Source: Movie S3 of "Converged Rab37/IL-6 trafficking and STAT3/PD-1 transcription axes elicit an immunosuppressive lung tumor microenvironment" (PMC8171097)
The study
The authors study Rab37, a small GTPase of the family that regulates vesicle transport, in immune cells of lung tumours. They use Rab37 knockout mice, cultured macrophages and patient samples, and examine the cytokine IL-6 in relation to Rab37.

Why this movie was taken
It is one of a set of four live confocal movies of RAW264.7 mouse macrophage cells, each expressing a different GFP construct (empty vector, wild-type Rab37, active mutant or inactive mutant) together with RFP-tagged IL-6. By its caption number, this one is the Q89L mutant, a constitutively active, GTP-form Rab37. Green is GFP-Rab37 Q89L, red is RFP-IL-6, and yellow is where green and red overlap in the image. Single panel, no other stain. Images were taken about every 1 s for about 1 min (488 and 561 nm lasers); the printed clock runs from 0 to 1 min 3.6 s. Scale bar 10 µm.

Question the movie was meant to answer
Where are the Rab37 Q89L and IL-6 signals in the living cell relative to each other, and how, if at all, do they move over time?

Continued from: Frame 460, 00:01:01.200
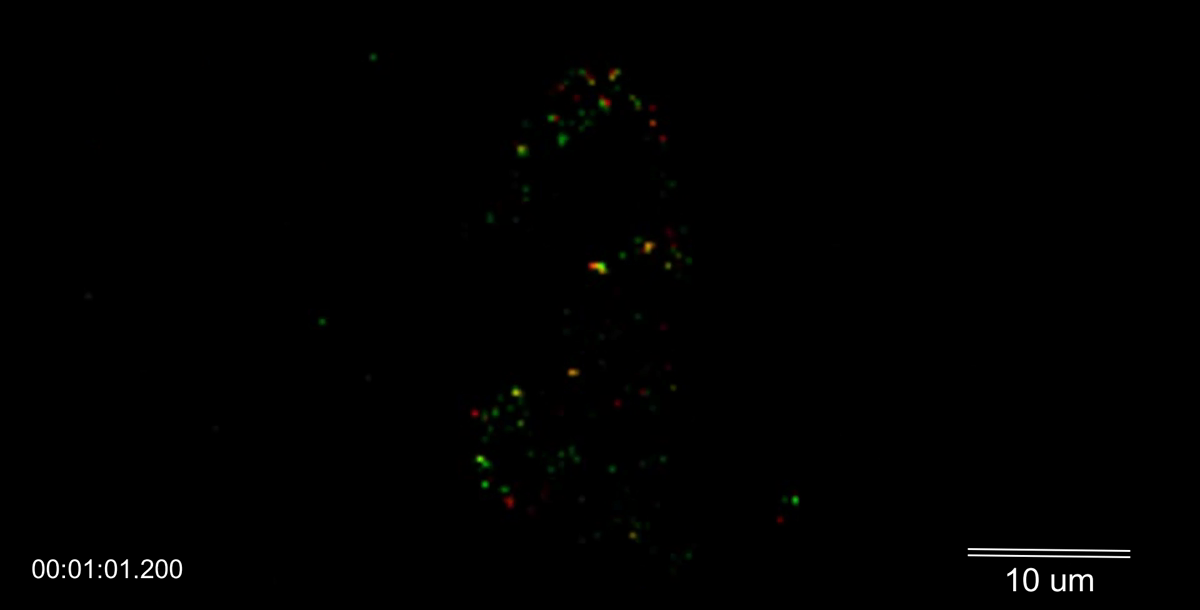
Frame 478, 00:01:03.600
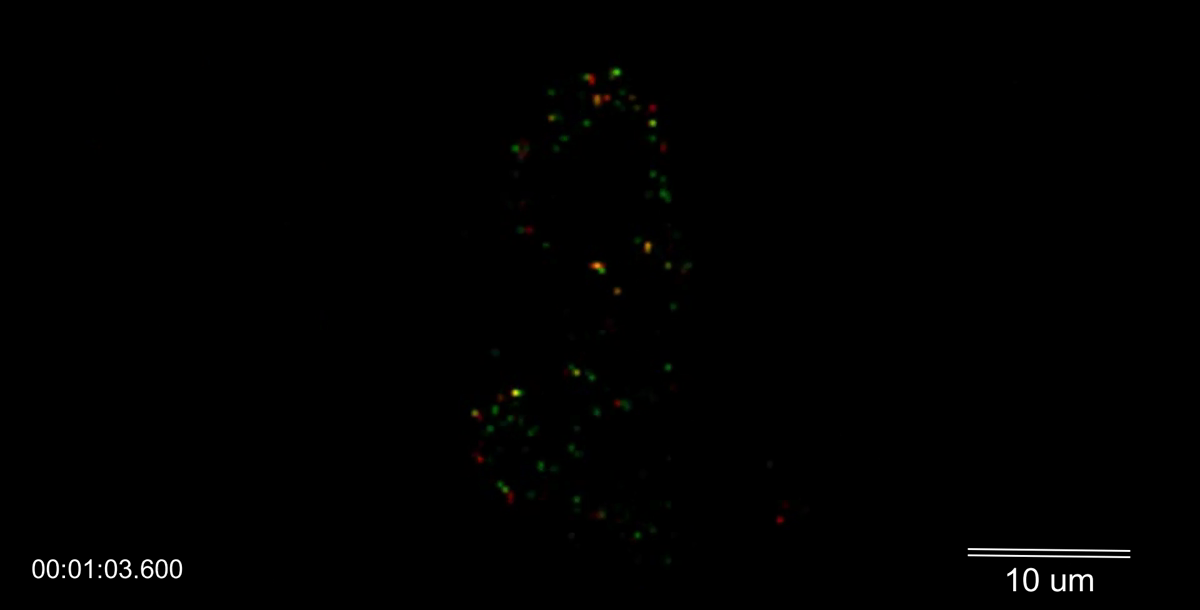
The compartment at the nuclear edge facing the narrow body dims, losing Rab37 by about 40% and IL-6 by about a quarter. The polarised pair becomes an IL-6-weighted core with a small Rab37 tail, still fitting endosomal domains or clustered vesicles, though movement in depth would also dim both. A mixed punctum appears about 1.9 µm away in two images that share a scan; it could have budded off, but no track links them.

The far lobe's rim shows opposite exchanges within 3 µm: one IL-6 site gains Rab37 overlap, while a Rab37-rich site is replaced by IL-6. The upper-rim carrier keeps bright overlap throughout, whereas the lower narrow-body punctum loses most of its IL-6, too late to judge whether that lasts.

Over this minute, Rab37 Q89L and IL-6 overlap partly but far more than chance placement would give. Most overlap sits at nearly fixed compartments and varies from scan to scan, much of it within counting noise. The best evidence for shared membranes is the flank compartment that crept nearly 0.9 µm with both signals moving together before it faded. The movie shows no fast joint transport and no demonstrated secretion.

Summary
Rab GTPases in the GTP form recruit motors, tethers and fusion machinery to vesicles, and macrophages normally export IL-6 through the Golgi and partly through recycling endosomes (PMC4209870). Here, Rab37 Q89L and IL-6 occupied separate and overlapping puncta around a probable nucleus, in the narrow body and in the far lobe. Many Rab37 puncta lacked detectable IL-6.

Most larger IL-6 compartments stayed nearly in place for the whole minute while their Rab37 overlap varied. At the nuclear edge facing the narrow body, IL-6 had overlap at 9.6 s, a Rab37 tail at 21.6 s, almost no Rab37 at 27.6–30 s and 37.2 s, renewed overlap by 39.6 s, and a strong Rab37 excess at 46.8 s. One large compartment on the nuclear flank crept nearly 0.9 µm along the nuclear edge and outward by about 45–50 s, with both signals moving together, then faded. The upper narrow-body carrier held overlap from about 10 to 25 s, lost Rab37, kept IL-6 for about 5 s more, then disappeared by 34 s and returned only briefly. Both total signals fell by more than 60%, a third of that amount or more at the first step, which scan blending, bleaching or focus could explain. I saw no fast joint run or proven secretion.

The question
The movie answers this partly. Rab37 Q89L and IL-6 overlap at some sites, sit side by side at others, and are often separate (0, 9.6, 21.6, 39.6 and 63.6 s). Over the whole movie about half of the brightest IL-6 positions also carry bright Rab37, against about 2% when one signal is shifted by under 1.5 µm, so the overlap is not chance. The clearest shared compartments lie at the nuclear edges, on the far side of the nucleus (strong overlap from about 26 to 41 s) and on the far lobe's rim.

They move little. Only the flank compartment shows clear joint displacement, about 0.02 µm per second. Fast co-transport and release are not shown. Each image after the first blends two scans, so changes spread over two images count once, and small puncta in one optical section cannot be followed. Bright overlap far outside the cell (34.8–43.2 s), on a particle drifting at up to about 1 µm per second, shows that overlap, and even joint movement, need not mean secretion.

The same overlap measure gave about 17% for empty-vector GFP, 26% for inactive T43N and 60% for wild type. That direction suits GTP-dependent association, but it is one movie each, with differing brightness and a higher chance level (about 9%) for wild type, and some overlap occurs even with GFP alone.

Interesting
First, Rab37 left two IL-6 carriers within about 2 s of each other (26–28 s), and at the upper narrow-body site the IL-6 vanished about 5 s later. GTP-locked Rabs should resist removal by GDI, so small Rab37 vesicles may dock and depart. I am fairly sure of those losses, not of their cause. At most sites, however, Rab37's share keeps no memory beyond the blended scans and scatters about as counting few photons predicts. Fast volumetric imaging with simultaneous channels, plus FRAP, would separate exchange from depth and noise.

Second, the flank compartment's creep with both signals together is the best evidence here for a shared membrane, at moderate confidence. The arch at the nuclear edge facing the narrow body, with IL-6 and Rab37 at opposite ends at 61.2 s, could be a sorting endosome or a vesicle cluster; confidence is low, because it spans about three image samples. Super-resolution or correlative electron microscopy with Rab11, EEA1 and Golgi markers would tell.

Third, a stationary spot about 7 µm outside the cell recurred through most of the minute, Rab37-rich at 0 s, IL-6-only at 21.6 s and Rab37-rich again at 46.8 s. It may be a shed fragment, an unseen protrusion or debris, and its swings are as wide as those of carriers inside. Recurrence is fairly sure; its identity is not. A membrane dye and untransfected controls would test this.

